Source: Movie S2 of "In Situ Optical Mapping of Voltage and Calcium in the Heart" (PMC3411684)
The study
The authors build an optical mapping system with one fast camera and switched LEDs, and test it with a near-infrared voltage dye and a red-shifted calcium dye in isolated rat hearts and in blood-perfused hearts of living rats.

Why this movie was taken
It is a voltage recording in the open chest of an anaesthetised, ventilated male Sprague-Dawley rat, in sinus rhythm, without coronary ligation. The dye di-4-ANBDQPQ, injected into the ascending aorta, reports membrane voltage. Blebbistatin was given to reduce, but not eliminate, contraction, so some motion artefact may remain; cardiopulmonary bypass supported the circulation. Single panel labelled "Voltage": normalized fluorescence in false colour, blue low to red high (presumably red = more depolarised; no colour bar in the frames). Uniform dark blue outside the outline is background. The camera ran at 510 or 530 frames per second; the movie's time step is not stated and no clock or scale bar is printed. Images were filtered in time and space.

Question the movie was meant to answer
Can membrane voltage changes be mapped optically across the heart in vivo, and how does the signal vary over space and time?

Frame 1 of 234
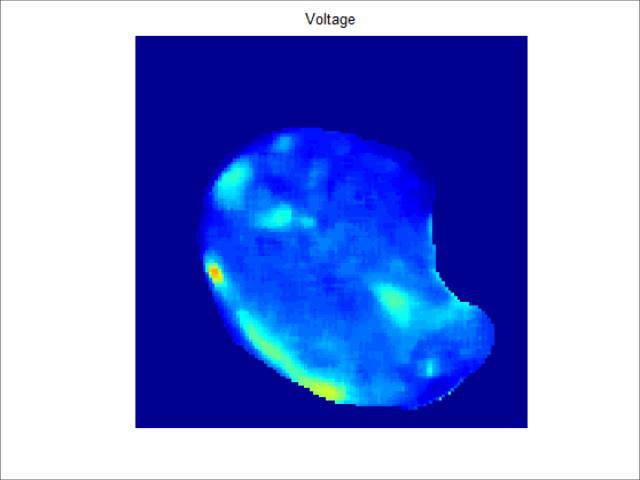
The ventricular muscle in the exposed epicardium of this living rat heart is mostly near rest, probably in diastole between sinus beats, since normalized di-4-ANBDQPQ fluorescence is low over most of the broad surface. The dye sits in the myocyte membranes, so each pixel averages the voltage of many cells, presumably plotted so that depolarisation reads high.

In a normal beat, the sinus node's impulse crosses the atria, pauses at the AV node and runs through the Purkinje network into the ventricular wall. There sodium channels fire the upstroke and gap junctions pass it from cell to cell. Rat ventricle then repolarises quickly, because strong transient outward potassium current leaves little plateau. Blebbistatin inhibits myosin, weakening contraction while largely sparing this electrical activity. The recording tests whether that cycle can be mapped in a heart that still moves and is perfused with blood.

A few areas already read higher: a narrow strip and small focus along one margin, and isolated patches elsewhere, including near the smaller lobe, whose anatomy I cannot assign. They could be muscle still repolarising or activating early, but scattered islands and a bright rim suit residual motion or uneven dye signal better. Whether they rise and fall with the rest of the myocardium should help decide.

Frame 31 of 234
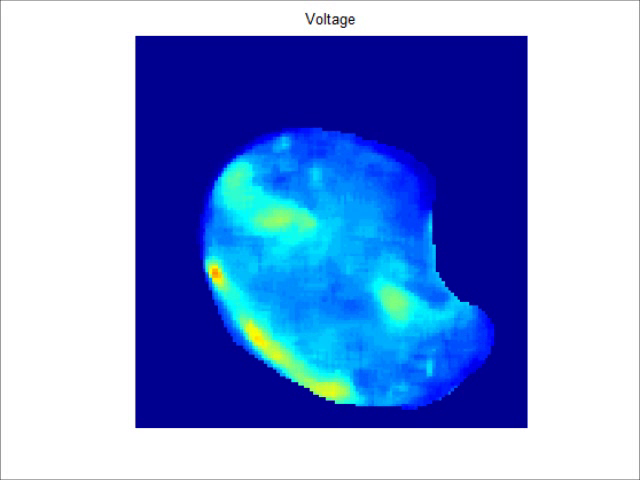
The upper leading wall of the ventricle is probably starting to depolarise as the sinus impulse reaches it. The di-4-ANBDQPQ signal creeps up over the central and marginal muscle through frame 30, then makes its first large step at frame 31, more than twice the one before. That step is strongest between and around the two upper patches, suggesting that excitation reaches the surface there first, and it fades with distance. In other hearts, Purkinje fibres excite the inner wall and activation breaks through to the epicardium at a few sites. The dye also averages through the wall: in rabbit heart, a related near-infrared dye stretched an upstroke of about 2 ms to 10 ms or more (PMC4400155), so a blurred front is expected.

The marginal strip brightens too, while the upper edge opposite and the smaller lobe stay low. Because the upper patches keep their places and ride on the general rise, they probably combine real voltage change with a local offset. The small marginal focus barely changes so far. Contraction normally lags the upstroke, but motion carried over from the previous beat could contribute to the early creep.

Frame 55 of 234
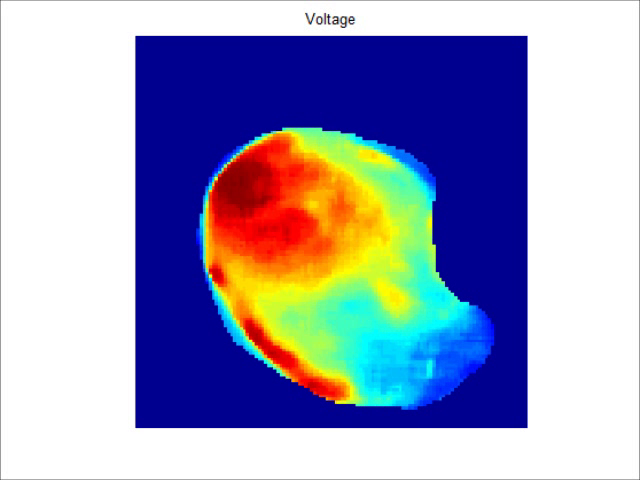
Excitation is now spreading out from the upper leading wall, where sodium entry has probably driven the myocytes up from rest and calcium current is beginning to sustain them. The di-4-ANBDQPQ signal climbs steeply from frame 37, most in and around the two merged patches. The half-maximal level is passed first there, near frame 40, then in the mid-wall and the centre by about frame 55, while the lower wall toward the smaller lobe and the lobe have scarcely risen. This ordered expansion fits conduction through gap junctions from an early breakthrough site better than a rise of the whole surface together, although depth averaging leaves the front broad.

The movie holds each picture for six frames. If each picture is one camera exposure, the steep climb here takes only about 8 ms, a plausible length for an optical upstroke and for spread across part of a rat ventricle.

The small marginal focus now rises too, so it takes part in the beat. The smaller lobe gains little, perhaps because it is activated later or is different tissue.

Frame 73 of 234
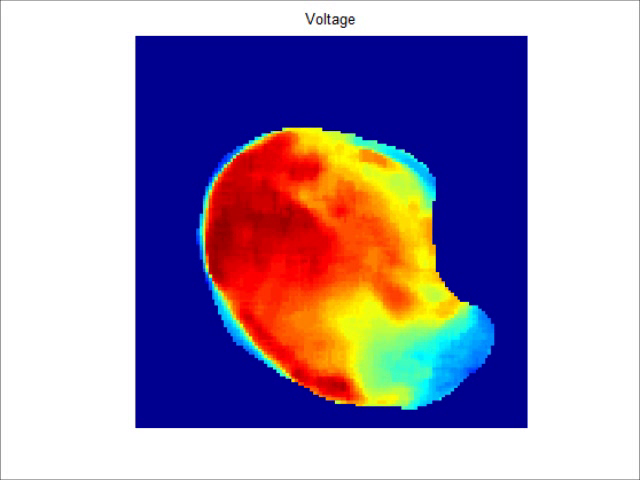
The ventricular muscle is nearing its depolarised peak, but not everywhere at once. The upper patch that led the rise has already passed its maximum, near frame 55, and eased slightly by frame 73. Meanwhile the muscle beside and below it keeps climbing, so the strongest di-4-ANBDQPQ signal shifts down along that side, and the lower central wall gains most.

The early patch may be starting to repolarise through transient outward potassium current, which is dense in rat epicardial myocytes (PMC2862027), as later muscle still depolarises. A lag of a few camera exposures, roughly 6 ms, is easily within conduction across a rat ventricle. Contraction sliding brighter tissue under fixed positions could also shift the peak, and the gradual change keeps that possible.

The small marginal focus is now absorbed into equally high muscle, and the strip's upper part dims slightly. The smaller lobe also rises, modestly and mainly on the side nearest the ventricle, so it takes part in the cycle or picks up neighbouring signal through the spatial filter.

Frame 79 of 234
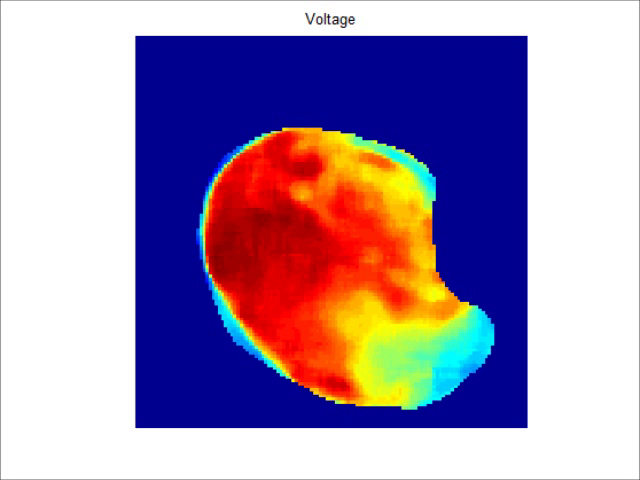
The ventricular muscle is splitting into two phases: tissue that led the rise is probably beginning to repolarise while later muscle is still approaching its peak. The upper muscle near the leading margin dims a little further, whereas the di-4-ANBDQPQ signal keeps rising through the centre and gains most in the lower wall, the opposite upper muscle and the smaller lobe. The strongest signal therefore settles lower on the leading side. Early muscle losing voltage through potassium current as calcium current wanes would give this order, but contraction could shift the peaks similarly.

The marginal strip fades slightly as the wall beside it catches up, so its earlier prominence probably reflected earlier timing or an edge effect.

The smaller lobe now rises across its whole width, including the side farthest from the ventricle, so spillover through the spatial filter looks insufficient. Its rise continues smoothly from that of the adjoining lower wall, as late-activated ventricular muscle would. In sinus rhythm atrial muscle normally fires before the ventricles, so an atrial upstroke is less likely, though I still cannot assign the lobe's anatomy.

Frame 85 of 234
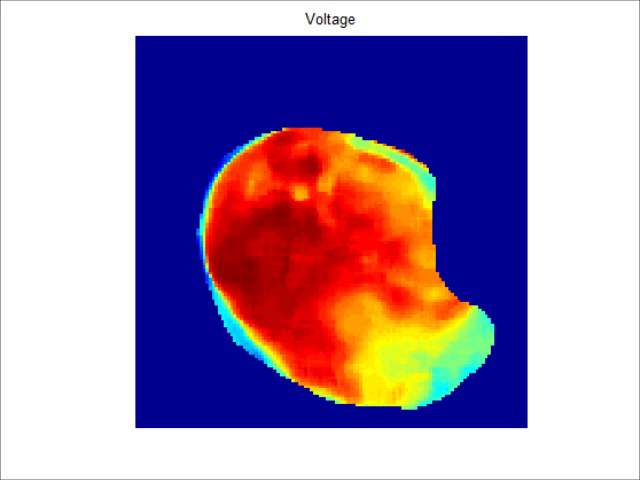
Depolarisation is near its crest in the leading half of the ventricle and still advancing elsewhere, with the earliest muscle sliding further into repolarisation. The di-4-ANBDQPQ signal falls again in the upper muscle near the leading margin, while it rises in the lower central wall, the opposite upper muscle and, fastest, the smaller lobe, which is only about half-way up. The peak therefore keeps moving down and inward, which fits potassium current restoring the first-activated cells as excitation reaches the last ones.

The decline is patchy, however: small islands dim beside an upper patch that is still strengthening. Gap junctions tend to even out voltage between neighbouring myocytes, so such tight contrasts more likely reflect contraction moving vessels or unevenly stained tissue, or local noise. A focus on the lower margin also fades beside rising muscle, again suggesting an edge or motion contribution.

The smaller lobe's continued rise confirms a delayed signal there, but cannot by itself separate late voltage from motion.

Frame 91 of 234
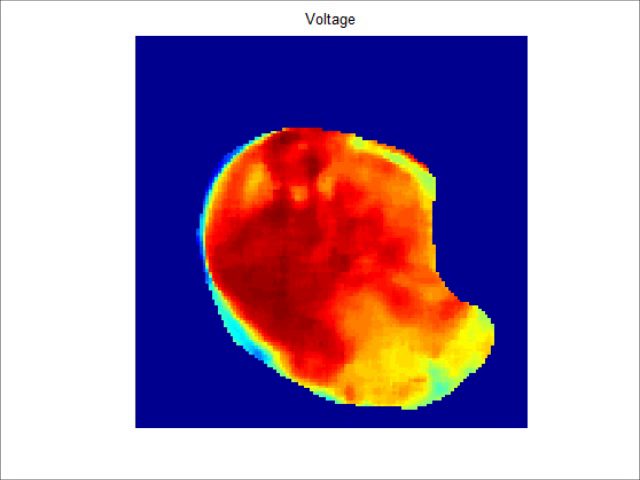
The last part of the ventricle is now depolarising while muscle along the leading margin is probably repolarising further. The di-4-ANBDQPQ signal falls in a broadening band of upper marginal muscle, yet rises in the lower wall, the opposite upper muscle and, most clearly, the smaller lobe. Earlier loss of sodium and calcium current, with potassium efflux dominating, would explain the fall. The late rise fits conduction: the half-way level is passed near frame 40 in the upper leading wall and near frame 87 around the lobe, about eight pictures later. If each picture is one camera exposure, that is some 16 ms. In anaesthetised rats reperfused after brief coronary occlusion, epicardial electrodes gave median activation times of 10 to 13 ms after QRS onset (PMC6941092), so this delay is long but of the right order.

Contraction may still add to the late signal, and inward wall movement could also widen the low marginal band. One small island recovers slightly while another nearby dims, supporting local motion or noise over separately repolarising cells.

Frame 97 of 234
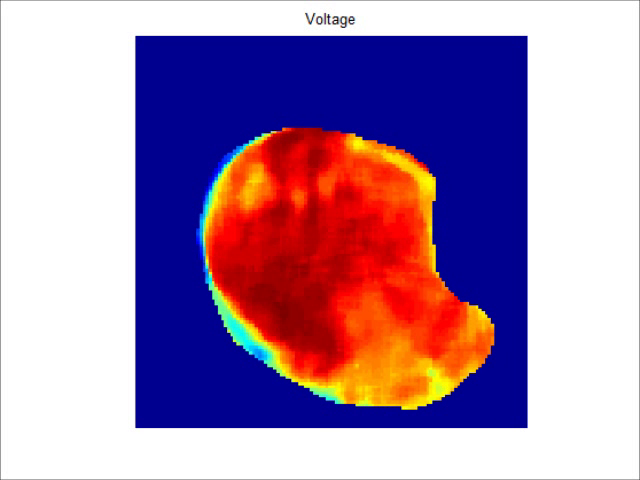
Repolarisation has probably spread from the leading upper margin into the adjoining mid-wall, where the di-4-ANBDQPQ signal now eases from its peak and the strongest signal contracts into the lower central wall. Potassium efflux overtaking waning calcium current would produce this decline. The fall is shallow, so most of that muscle still reads close to its maximum rather than recovered.

The opposite upper muscle, the lower wall beside the smaller lobe and the lobe itself keep rising and narrow the gap with the rest of the heart. Their rise continues seven pictures after the leading patch peaked, about 14 ms if each picture is one camera exposure. Conduction delay plus the slow optical upstroke could account for most of that, with contraction or slower repolarisation as possible additions.

Two of the small upper islands now rise with nearby muscle while the one nearest the margin stays low and spreads slightly. They therefore look less like random noise than I suggested, and more like local offsets, perhaps from vessels or uneven dye, on the regional signal.

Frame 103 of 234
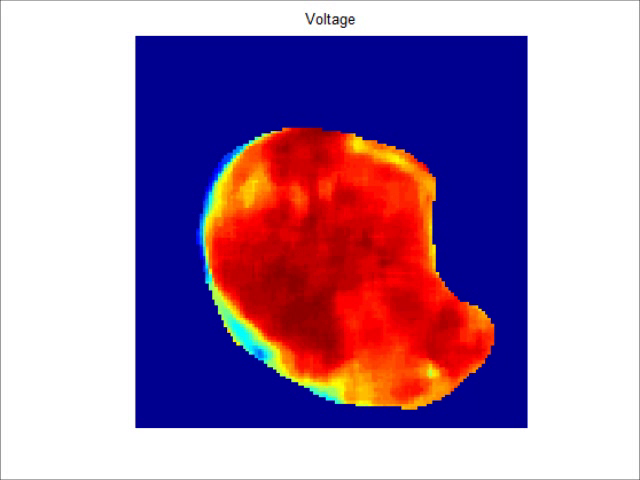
The ventricle's later regions are catching up, so most of the imaged muscle now reads near its maximum while the leading side slowly declines. The di-4-ANBDQPQ signal rises most in the lower wall beside the smaller lobe and in the lobe, and more modestly in the opposite upper muscle. The lower central wall holds its peak, as it would where calcium current still roughly balances potassium efflux.

The fall remains clearest in the upper leading margin, but the muscle below it and the leading edge beside the mid-wall also keep easing, so early repolarisation is still advancing on that side, gradually and without a front.

The late regions now rise about 16 ms after the leading patch peaked, if each picture is one camera exposure, which late conduction can largely explain; contraction shifting or tilting the lobe could add to it. Each point appears scaled to its own maximum, so weakly responding tissue reaches the same high level, and the lobe's catching up need not mean equal depolarisation.

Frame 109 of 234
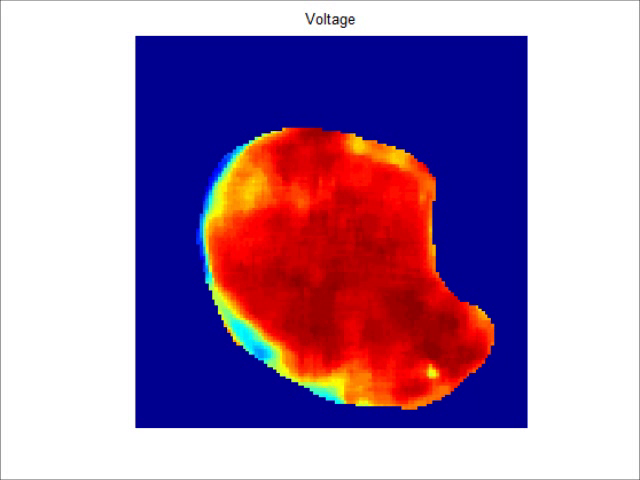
The ventricle's earlier-cresting muscle is probably entering early repolarisation while its latest region approaches its maximum. The di-4-ANBDQPQ signal eases slightly in the leading part of the lower central wall and the mid-wall nearest the leading margin, but rises in the lower wall beside the smaller lobe and in the lobe, which now share the highest level. The sharp step that separated these two parts of the lower wall has almost gone, as the later side rises to meet a slightly falling one.

Potassium efflux overtaking calcium current would explain the decline, which now takes in most of the leading half. The opposite upper muscle and its low rim still rise modestly; late activation could do this, and contraction may contribute, especially at the rim.

The inner upper islands blend further into their surroundings, but the one nearest the margin and a small focus beside the lobe stay low, consistent with fixed local offsets from vessels or uneven dye.

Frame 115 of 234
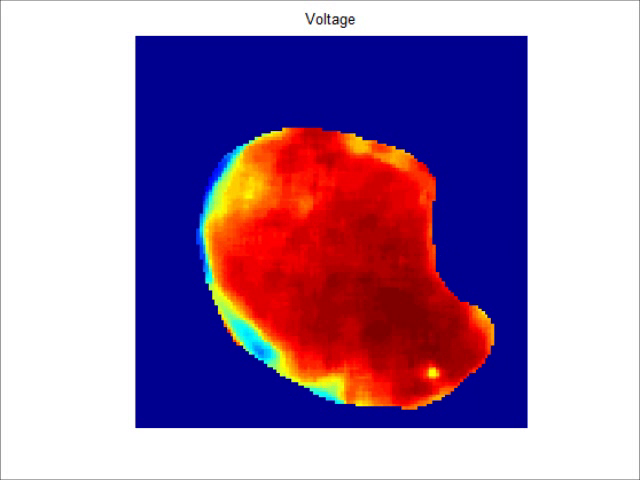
The ventricle is probably drawing further into early repolarisation on its leading side, while muscle toward the smaller lobe holds or reaches its crest. The di-4-ANBDQPQ signal falls in the upper leading muscle and in the wall just below it. It rises along the wall facing the notch and in the lower wall beside the lobe, so the surface now grades fairly smoothly from lower on the leading side to highest near the lobe.

This strengthens the case for the decline extending through the mid-wall. Potassium efflux overtaking calcium current in the order regions crested would explain it. If each picture is one camera exposure, the muscle near the lobe crests about 20 ms after the leading patch, only slightly more than the delay between their upstrokes, so most of the gradient can come from activation order. Wall movement, such as tilting or rotation in contraction, could produce a similar broad gradient and may contribute.

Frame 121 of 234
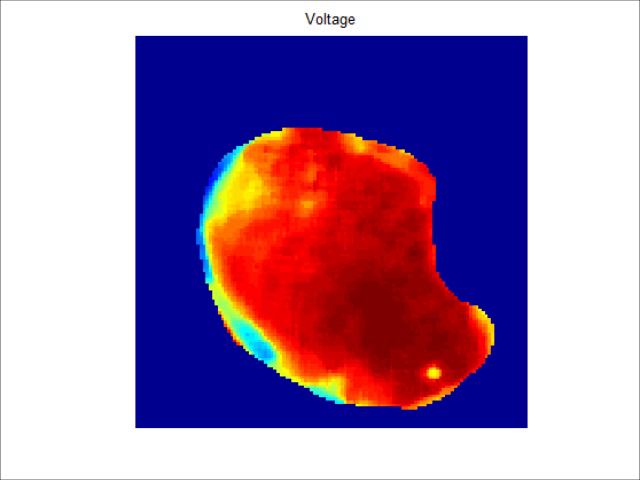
The ventricle's two sides are diverging: muscle along the upper leading margin and through the leading half is probably repolarising further, while the lower central wall and the muscle facing the notch are still at or climbing to their crest. The low di-4-ANBDQPQ patch in the upper leading wall deepens and spreads down the margin, as potassium efflux outlasts calcium current there, whereas the highest signal widens from beside the smaller lobe into the lower central wall on that side.

That widening comes from muscle still on its first rise. The part of the lower wall that crested earlier, nearer the leading margin, keeps falling, so no region needs to depolarise twice. The surface average has now stopped rising, marking the turn from depolarisation to recovery for the ventricle as a whole. The lobe's outer tip slips while the lobe's body holds, which suits motion or edge mixing at that curved rim.

The inner upper islands stand out again as nearby muscle falls, consistent with local offsets on a regional decline.

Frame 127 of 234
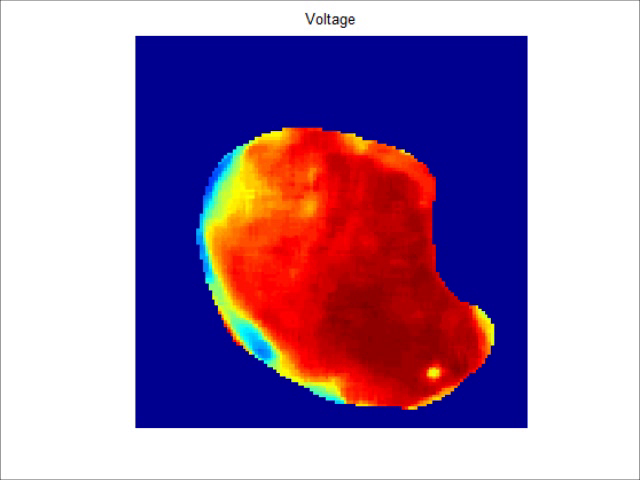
Recovery has now overtaken depolarisation across the ventricle as a whole: for the first time far more of the surface falls than rises, and potassium efflux probably exceeds waning calcium current in most of the leading half. The di-4-ANBDQPQ signal falls further in the upper leading wall, and the lowered region widens to meet the inner islands and reaches into the mid-wall below. The centre and the muscle between it and the smaller lobe also slip from their maximum, while the lower central wall, the opposite upper muscle and the wall facing the notch stay high. Regional timing and contraction could both produce this gradient from the leading side across the ventricle.

Taking each held picture as one camera exposure, the climb from frame 31 to the crest near frame 121 has taken about 30 ms for the surface as a whole, while individual regions climbed faster. That is a believable sum of conduction across the ventricle and an upstroke blurred by depth averaging, though contraction may have rounded the crest.

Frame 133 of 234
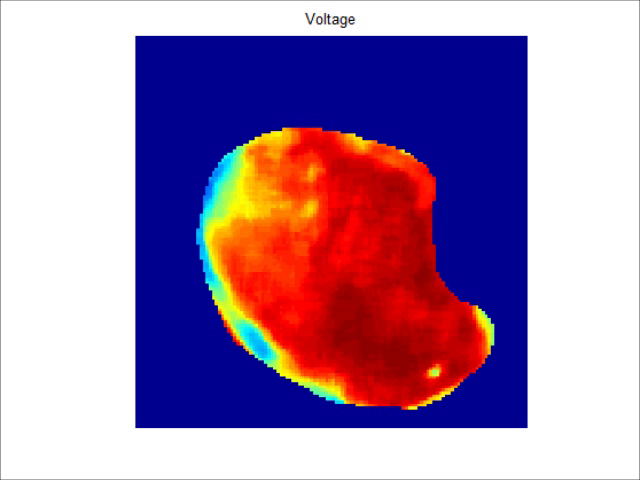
Repolarisation has probably become established across the central ventricle as well as the leading wall, as potassium efflux starts to outweigh calcium current there too. The di-4-ANBDQPQ signal eases for a second picture in the centre and toward the smaller lobe, so the highest region breaks up and shrinks to the lower central wall and a strip facing the notch. The fall is still shallow, and most muscle remains near its peak.

The upper leading wall falls only a little further, so recovery there is gradual, without a sharp front. Two low patches at the very edge on the leading side rise slightly while muscle just inside them falls or holds; contraction or edge mixing explains that better than renewed depolarisation. The small focus beside the lobe dims with its surroundings, keeping its offset, as uneven dye or a vessel would.

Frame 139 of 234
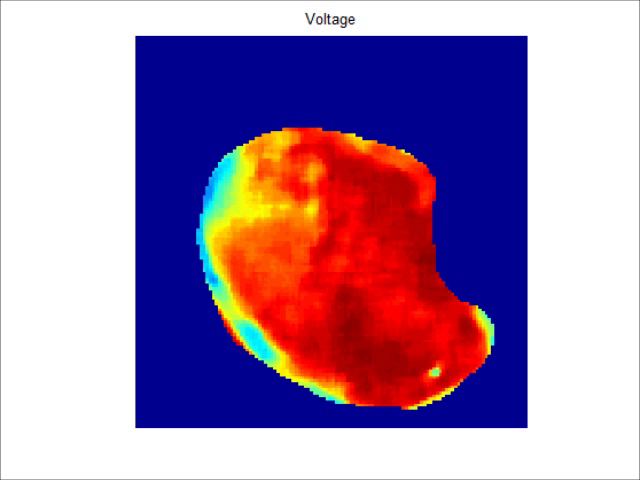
The ventricle is probably continuing its slow early repolarisation, with muscle on the leading side still ahead. The di-4-ANBDQPQ signal falls most clearly in the mid-wall below the upper leading patch. It also eases between the centre and the smaller lobe, leaving the highest signal in the lower central wall, along the notch and in a small spot within the lobe. This third successive decline in the centre supports potassium efflux overtaking calcium current there, although the fall remains shallow.

The leading mid-wall now meets the central wall at a fairly distinct step, roughly in line with the inner islands. Gap junctions normally smooth voltage between neighbouring myocytes, so a fixed anatomical line, perhaps a coronary vessel or the boundary between ventricles, may divide regions with different timing, dye signal or motion. I cannot identify it here.

The low patches on the leading edge rise slightly again, opposite to the muscle inside them, which further favours contraction or edge mixing there.

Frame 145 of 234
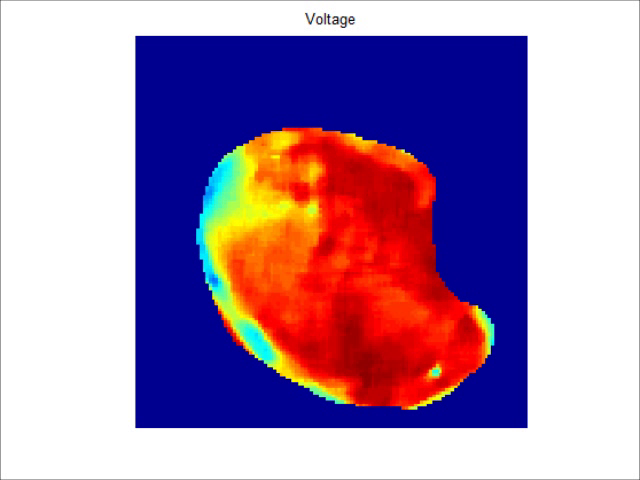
Early repolarisation is deepening between the centre and the smaller lobe, probably because potassium efflux now clearly outweighs calcium current there. The di-4-ANBDQPQ signal falls most clearly in that muscle, as it has since about frame 127, and the decline now includes the lobe and the lower wall beside it. The highest signal is left mainly in the lower central wall, with a thinner strip along the notch. The decline is still shallow over most of the surface.

Recovery still follows the order in which regions crested: the muscle between centre and lobe peaked near frame 115, slightly before the lower central wall, and falls before it. What sets this muscle apart is the steepness of its fall. Faster local repolarisation could do that, as could relaxation moving differently stained tissue beneath it, and this muscle also began the recording unusually high. In some hearts later-activated muscle has shorter action potentials, but this picture does not require that.

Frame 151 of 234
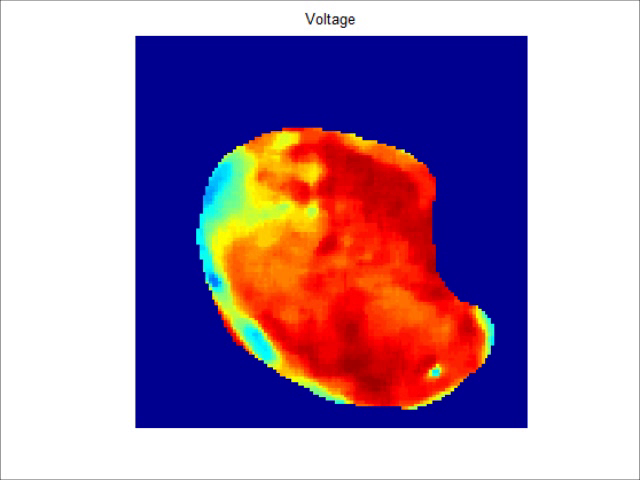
Early repolarisation is probably deepening through most of the ventricle, as potassium efflux outweighs calcium current in more of the wall. The di-4-ANBDQPQ signal falls again between the centre and the smaller lobe, where the shallow dip of frame 145 becomes a distinct lower patch. It also falls in the leading mid-wall and upper leading muscle. The lower central wall now eases too, its highest zone shrinking toward the lower margin, while the opposite upper muscle barely changes.

Recovery is thus appearing in separate regions rather than sweeping from the leading margin. That is plausible because each myocyte repolarises through its own channels, with gap junctions only evening out neighbours, but regional relaxation could add to the pattern.

The crest is also unusually rounded: rat epicardial action potentials normally peak sharply and fall quickly at first. Filtering, averaging through the wall's depth or residual motion probably broadens it, so I would not read action potential duration from this decline.

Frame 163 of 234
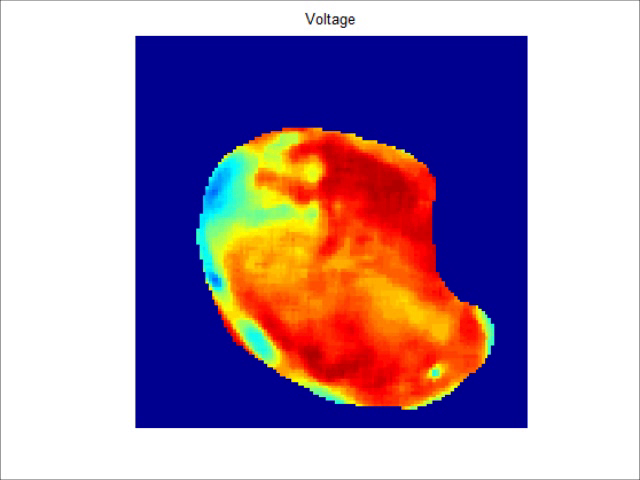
Repolarisation is probably gaining ground through the middle of the ventricle, as potassium efflux increasingly exceeds calcium current in muscle that was near its crest. The di-4-ANBDQPQ signal falls steadily across the interval in the leading mid-wall and the centre. The low patch between the centre and the smaller lobe lengthens into an oblique band, and intermediate tissue begins to link these two regions. Because the band deepens in place as it extends, local recovery fits better than a travelling front. Its shape might follow fibre direction, a vessel or a zone of motion.

The opposite upper muscle scarcely falls and now holds the broadest high region, while the lower wall keeps only a shrinking strip near its margin. Slower repolarisation or later activation could sustain that upper signal, as could residual contraction. The oval low patch on the leading edge rises slightly as nearby muscle falls, again favouring motion or edge mixing there.

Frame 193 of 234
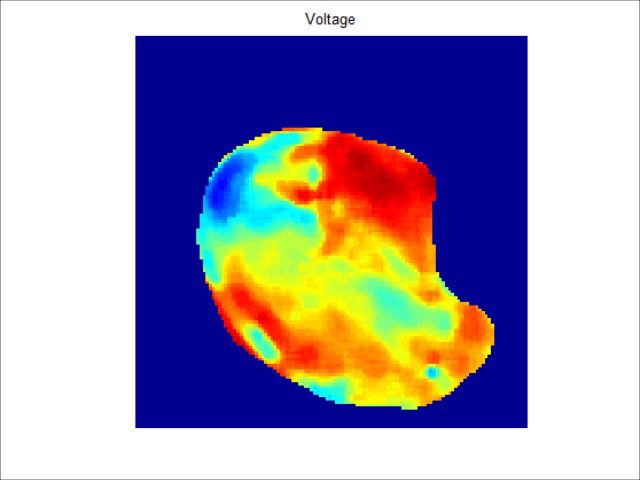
The ventricle's repolarisation is now general and steady, probably because calcium current is largely spent and potassium efflux, including inward-rectifier current that grows as cells near rest, dominates. The di-4-ANBDQPQ signal drops at a nearly even rate throughout the interval, about 2% of full scale per picture on average, through the leading mid-wall, centre and lower wall. The upper leading muscle, which led the rise, falls lowest. The oblique band near the smaller lobe deepens in place, and intermediate tissue now joins these two low regions across the mid-wall, again favouring regional recovery over a travelling front.

The opposite upper muscle still reads near its maximum, although its lower part along the notch is falling. Its sharp border with the recovering leading wall is hard to explain by action potential duration alone in well-coupled myocytes; different motion, dye signal or an anatomical boundary may contribute. Muscle surrounding the oval low patch on the leading margin rises while the wall beside it recovers, and so does the lobe's outer rim; both favour motion or edge mixing.

